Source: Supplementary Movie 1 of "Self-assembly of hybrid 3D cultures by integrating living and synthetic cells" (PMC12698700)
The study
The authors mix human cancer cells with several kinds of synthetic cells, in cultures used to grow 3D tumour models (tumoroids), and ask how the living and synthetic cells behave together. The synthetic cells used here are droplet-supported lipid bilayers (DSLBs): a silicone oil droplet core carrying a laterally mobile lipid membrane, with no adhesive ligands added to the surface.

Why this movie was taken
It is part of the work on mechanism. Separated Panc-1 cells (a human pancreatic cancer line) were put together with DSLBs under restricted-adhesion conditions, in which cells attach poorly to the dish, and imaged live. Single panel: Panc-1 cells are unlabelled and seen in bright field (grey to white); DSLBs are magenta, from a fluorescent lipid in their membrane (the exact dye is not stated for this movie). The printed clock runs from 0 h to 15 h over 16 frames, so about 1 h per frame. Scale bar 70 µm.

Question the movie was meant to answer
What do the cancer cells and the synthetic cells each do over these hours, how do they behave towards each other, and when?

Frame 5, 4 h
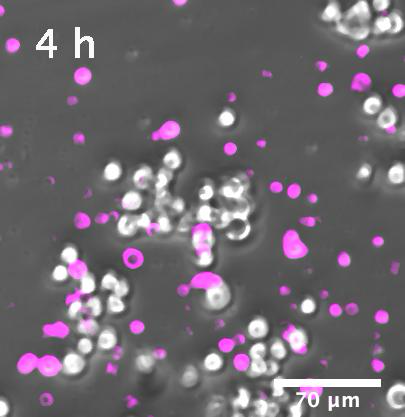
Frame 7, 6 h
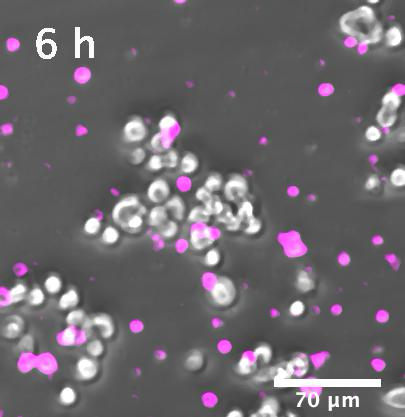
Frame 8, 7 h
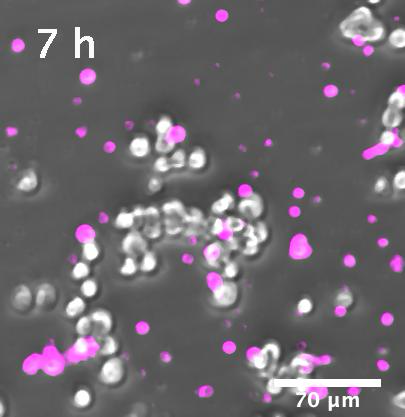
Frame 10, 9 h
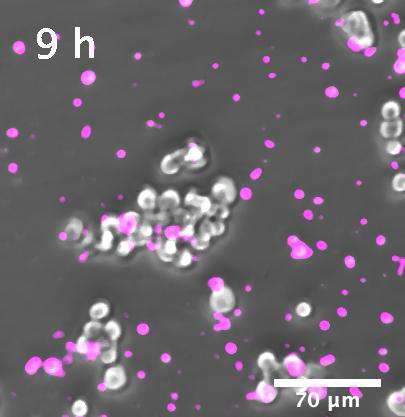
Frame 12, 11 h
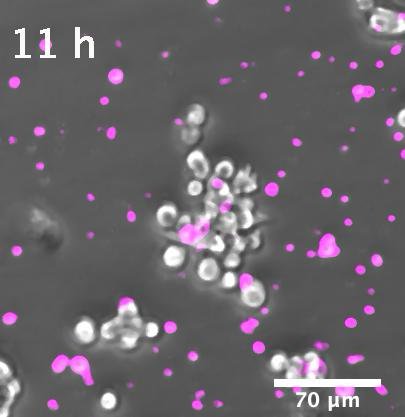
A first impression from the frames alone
Free droplets keep a nearly rigid constellation for hours, so they are probably pinned to the dish or held in a stiff medium rather than suspended. Seen: from about 4 h, well-separated round DSLBs keep almost the same mutual spacing (within a few micrometres) while the pattern shifts as a block. The lower-left doublet also keeps nearly the same orientation. At 0–3 h, positions are reshuffled much more. Established physics: a droplet several micrometres wide in water should diffuse by roughly ten micrometres or more in an hour, and a free doublet should turn randomly within hours. Inference: the droplets settled and stuck, or the medium is viscous or gelled. The late shared 'drift' may then be stage or dish movement. This changes the mechanism: after 4 h cells would have to dislodge anchored droplets, so an individual droplet moving against the field would show cell-generated force better than it would in free suspension.

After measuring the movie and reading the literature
Many loose synthetic droplets stop wandering
In this one movie, about half or more of the oil-droplet synthetic cells lying away from cancer cells keep the same place for three hours or more once the first few hours have passed, far too still for free droplets, so they are probably stuck to the dish, although the sticking itself was not tested.

Tests that would prove sticking could not be run: there is no height scan, fast imaging, cell-free control or viscosity reading, and the only other movie has no field of free droplets. What follows is one field at one frame per hour.

Seen. I removed the shared shift of the picture and asked whether droplets more than 10 µm from cells were still at their site three hours later. Early, few were: 1/15, 0/10 and 4/25 for windows starting at 0, 1 and 2 h. From 4 h on, half or more were: 11/22, 8/16, 19/34, 21/33, 16/26, and 18/25 at the end. Over six hours it is 11/21 and 12/26. Random sites give 0.5-1.8%. The retained droplets keep their spacing to under 1 µm with no rotation of the pattern, and their relative motion levels off (19 tracks), where free droplets should cover hundreds of µm2 per hour (calculated). The one doublet keeps its axis within a few degrees from 8 to 15 h.

Against a fully rigid field: about half the droplets do not keep one site for six hours, and 35 of 262 sites still empty within an hour late in the movie. The first reader's description holds for a growing subset, and 4 h is not a sharp onset.

Inferred. Holding at the dish floor is the best cause (80%). The medium is ordinary, the plates are untreated, and the droplets pellet; DSLBs carry the strongest serum band in the panel. A stiff medium fits poorly, because cells and other droplets move in the same frames. The late shift is mostly stage or dish motion, since cells share its direction, though hourly values differ by up to about 6 px.

Untested. The claim that cells dislodge anchored droplets is not shown. Three of six viewed cases had a resting droplet beside the aggregate gone an hour later, but the mover was not seen. The lobed droplet near the aggregate stayed put for 11 h.

The paper uses the movie to say cells pull droplets in. Figs 1, 2, S2 and S3 do not show floor retention. Particles settling onto sticky culture surfaces is known (nearest PMC6284276; model PMC3012653), and this droplet type sinks (PMC13096856). What is left as new is the time course for these droplets beside a forming tumoroid: an ordinary effect, useful as a caution when judging which droplets cells have moved.

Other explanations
1. Stiff or very viscous medium, about 5%. For: would freeze small motions. Against: none listed; emptied sites and rearranging cells share frames with fixed droplets. Viscosity not measured.

2. Settled but unstuck, slowed by the wall, about 4%. Against: calculated rms is still about 14-24 µm per hour versus under 1 µm in the fixed subset.

3. Weak or reversible tethering instead of firm contact: a form of surface holding, not separable here. The 35/262 late emptied sites would fit it.

4. Tracking artefact, about 3%. Against: random sites 0.5-1.8% and near-cell droplets 0.00-0.35 under the same rule. Survivor bias affects the MSD, not the site counts.

5. Raft at another interface or droplets linked to each other, about 8%. Against: droplets pellet, and they are far apart. Height was not tested; my earlier 'same focal plane' argument is withdrawn as unmeasured.

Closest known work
Nearest, PMC6284276 (opened by passages): 100-500 nm silica in serum medium deposits more on cell-free substrate than on cells, fitted by a 'sticky' floor. Same: particles settle and are retained on the floor between cells. Differs: hard small particles, fixed samples by electron microscopy, adherent A549 cells.
PMC3012653 (ISDD; opened by passages): settling model with an absorbing well bottom. Differs: model, no live tracking.
PMC13096856 (opened by passages): dsLBs mixed 'against sedimentation' during coupling, so this droplet type sinks. No dish sticking in those passages.
PMC7385057 (opened by passages): many hydrogel microparticles are left out of spheroids in low-attachment wells; no floor adhesion found.
PMC10620997 (search listing only): settled colloids on glass, loose versus firm adhesion.
Left as new: only the time course of site retention for lipid-coated oil droplets beside an assembling tumoroid, in one field.

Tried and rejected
Sharp onset at 4 h: rejected, retention rises over several hours. 'Most droplets stay for hours': narrowed after the site count, 11/21 and 12/26 over 6 h. Size effect after 8 h: none clear. Preferential loss near cells: automatic count 9/70 versus 3/223, p=0.0002, dropped, because of the six cases viewed one is a clock-overlay artefact and two are ambiguous. Cells dislodging anchored droplets: only 3 of 6 viewed cases clearly show a resting droplet gone an hour later; the mover was not seen, and these droplets were already by cells, so they may never have been on the floor. Loss of previously fixed far droplets: in 30 of 33 checked losses magenta remained at the site, so that rate is mainly thresholding. Repeated frames: none.

